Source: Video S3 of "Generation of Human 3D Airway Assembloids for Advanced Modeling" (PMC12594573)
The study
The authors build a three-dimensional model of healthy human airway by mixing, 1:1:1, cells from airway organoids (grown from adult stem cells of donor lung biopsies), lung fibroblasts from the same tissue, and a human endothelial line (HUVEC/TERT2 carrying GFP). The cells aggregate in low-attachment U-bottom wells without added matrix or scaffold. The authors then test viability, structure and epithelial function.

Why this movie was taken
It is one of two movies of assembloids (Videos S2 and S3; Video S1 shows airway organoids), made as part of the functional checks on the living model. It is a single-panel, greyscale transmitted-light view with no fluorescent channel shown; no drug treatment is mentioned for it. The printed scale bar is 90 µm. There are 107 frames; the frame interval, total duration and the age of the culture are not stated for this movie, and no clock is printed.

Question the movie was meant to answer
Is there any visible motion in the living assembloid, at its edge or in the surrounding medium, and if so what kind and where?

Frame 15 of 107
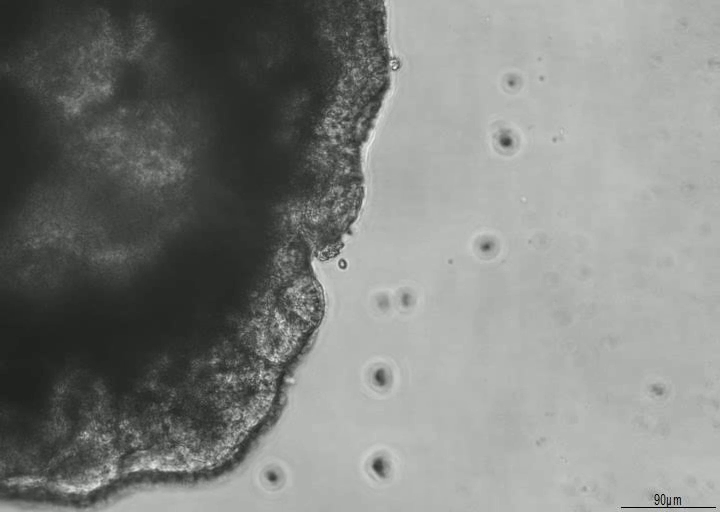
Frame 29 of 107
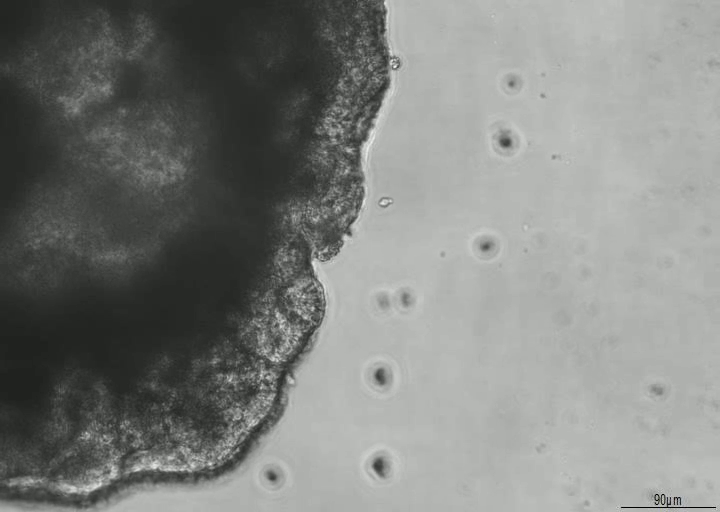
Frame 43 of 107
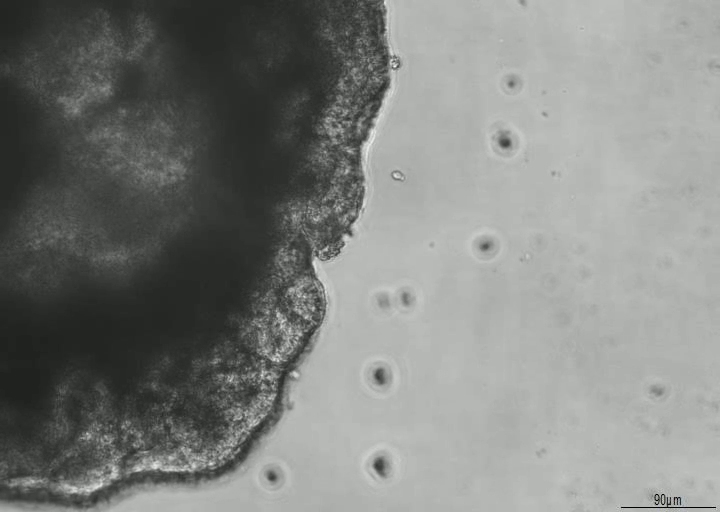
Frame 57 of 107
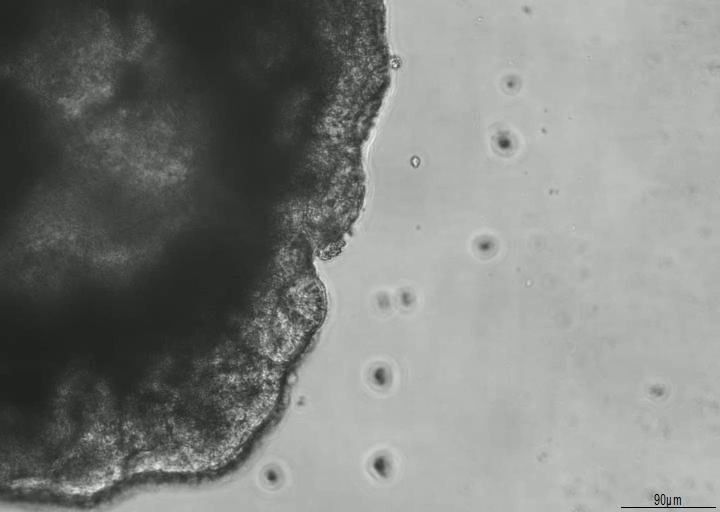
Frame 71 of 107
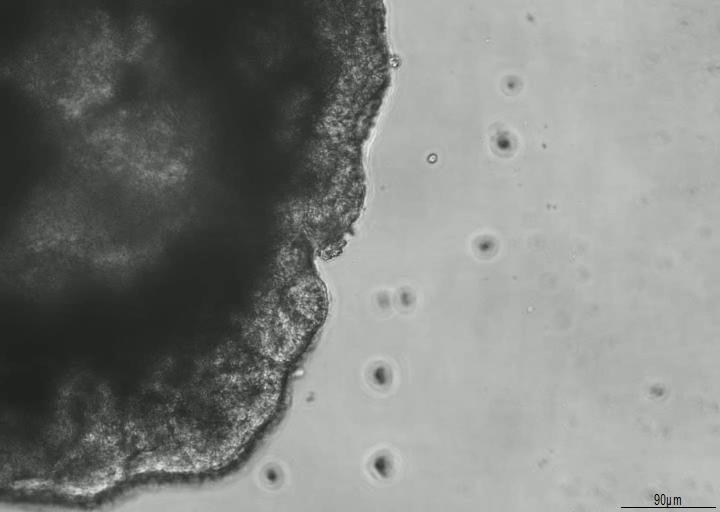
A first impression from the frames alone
Two tracers appear to cross the same spot in different directions, so the flow is not one flat, steady vortex. Seen: at about frames 25-34 the tumbling body passes this zone moving along the surface and outward. At about frames 64-71 the fine in-between particle passes nearly the same projected position moving along the surface and inward, and faster. Known: steady two-dimensional flow allows one velocity per point. Inference: the tracers are probably at different depths, with inflow at one level and outflow at another, or the current changed between the two passages. This qualifies the single-loop reading in my notes. Particle size or some self-propulsion is a weaker alternative. The fine particle is faint, so the exact crossing needs measuring.

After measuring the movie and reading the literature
Particle paths cross in current around airway tissue
In one movie, two drifting particles pass the same point beside a lab-grown airway tissue at different times, in directions about 64 degrees apart; the likeliest reason is that the current differs with depth, but depth was not measured.

Depth, the key quantity here, cannot be measured from this movie, so the cause of the crossing remains inferred. The crossing itself is real.

Debris around this airway assembloid drifts in a current that is fastest beside the tissue. The first reader noticed two particles passing one spot, just beyond the cleft between two lobes, in different directions. Tracking confirms it for that one pair. A tumbling body some 9 µm across passes at frame 33, moving along the surface and outward at 2.5 px/frame. A finer particle passes at frame 70, moving along the surface and inward at 5.4 px/frame. The paths meet at 64 degrees, about 23 µm from the tissue edge. Drift of a few pixels over the movie cannot produce this.

A steady, flat flow has one velocity at each point, so that picture fails. Either the particles differ in depth or the current changed during the 37 frames between them, and this pair cannot decide. There are 3 crossings in the movie; only 1 has the particles close in time. In that one a bright and a dark particle cross 15 frames apart, and at frame 43 they are about 7 px apart at the same moment, yet move at about 2.0 and 0.8 px/frame. A change in time does not explain that; different depth does. In 3 of 3 pairs the two particles have opposite contrast, which fits different focal levels but may reflect particle type.

Some measurements weaken the case. The close pair move in broadly the same direction, so they show speed varying with depth, not opposed currents. Most long tracks slow during the movie, and two dark bodies gave different speeds near one place at different times, so steadiness is only approximate. Three far particles do repeat nearly the same transit, in 24, 24 and 26.5 frames.

I put different depths at about 70% for the original pair and a local change near the slowly shifting cleft at about 18%. Inflow at one level with outflow at another rests on 1 of 3 crossings and is untested. Ciliary drive is also inferred, although the paper shows multiciliated cells on its assembloids. The other two movies have too few tracers to test this.

The passages and figures read report no current. The nearest study, of beads at human nasal edges, kept only straight tracks. What is new is one measured example; its use is as a caution that a projected flow map can mix depths. Beads tracked in depth would settle it.

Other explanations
1. Local current near the cleft changed between frames 33 and 70 (about 18%). For: the lower lobe shifts about 8 px over the movie, several tracers slow, and nothing samples the point twice. Against: both tracks are smooth, far transits differ by only about 10%, and the change needed is a 64 deg turn with doubled speed. 2. Size effect or contact with the tissue makes the large body leave the streamline (about 7%). For: it is some 9 µm across, the fine particle about half that. Against: 23 µm from the edge it should be clear of cilia, and the expected finite-size correction is a few per cent (inference, not computed for this geometry). 3. Self-propelled body, such as a shed ciliated cell (about 4%). For: it tumbles and its identity is unknown. Against: it slows from about 6 to 0.3 px/frame as it leaves the tissue, as a passive particle would. 4. Tracking error, drift or spliced frames (under 1%): not supported by checks. For the close pair in particular, the slow dark particle could be held back near the well floor; that is still a depth difference, but says nothing of opposed flow.

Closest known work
Nearest, opened: PMC5510807, beads beside human nasal ciliated edges in water; bead speed falls with distance from the edge. Same: side view of a ciliated human airway edge with tracers. Differs: only beads on straight tracks near the edge were kept and the model is 2D, so crossing paths fall outside it. Also opened in part: PMC12779159, simulated 3D flow over scattered airway cilia clusters with swirls and vertical transport; a flat patch, no assembloid, no experiment. PMC7616087, Xenopus multiciliated cells as active vortices, flow falling with height; other tissue, no crossing tracks in passages read. PMC7200650, coral ciliary vortices, described as stationary with 2D geometry. PMC4980428, modelled 3D flow in Kupffer's vesicle, where untilted equatorial cilia give opposite rotation in the two halves; enclosed cavity. PMC9089294 (apical-out airway organoids) and PMC5364668 (nasal spheroids, some rotating): beating or rotation, no map of surrounding flow in passages read. Seen as abstract only: PMC11870595 (mosaic of microflows in brain ventricles). What is left as new: only the measured crossing beside an airway assembloid, in one movie; the physics is expected.

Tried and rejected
Drift and lobe motion as the cause. Automatic tracking of the fine particle from about frame 72: locks onto tissue, discarded. Linking it to the later outward particle: backward tracking loses it at about frame 81, so the link stays inferred. Two large dark bodies near (537,45) as a steadiness test: 0.74 px/frame near frame 103 against about 1.6 near frame 8; contrast differs, so depth and time cannot be separated, and this result does not support steadiness. The crossing at (519.9,184.2) is real but 62 frames apart, so it cannot exclude a change in time. Crossings in Videos S1 and S2: too few tracers. Absolute speeds: no frame interval. Depth: cannot be measured from this file.

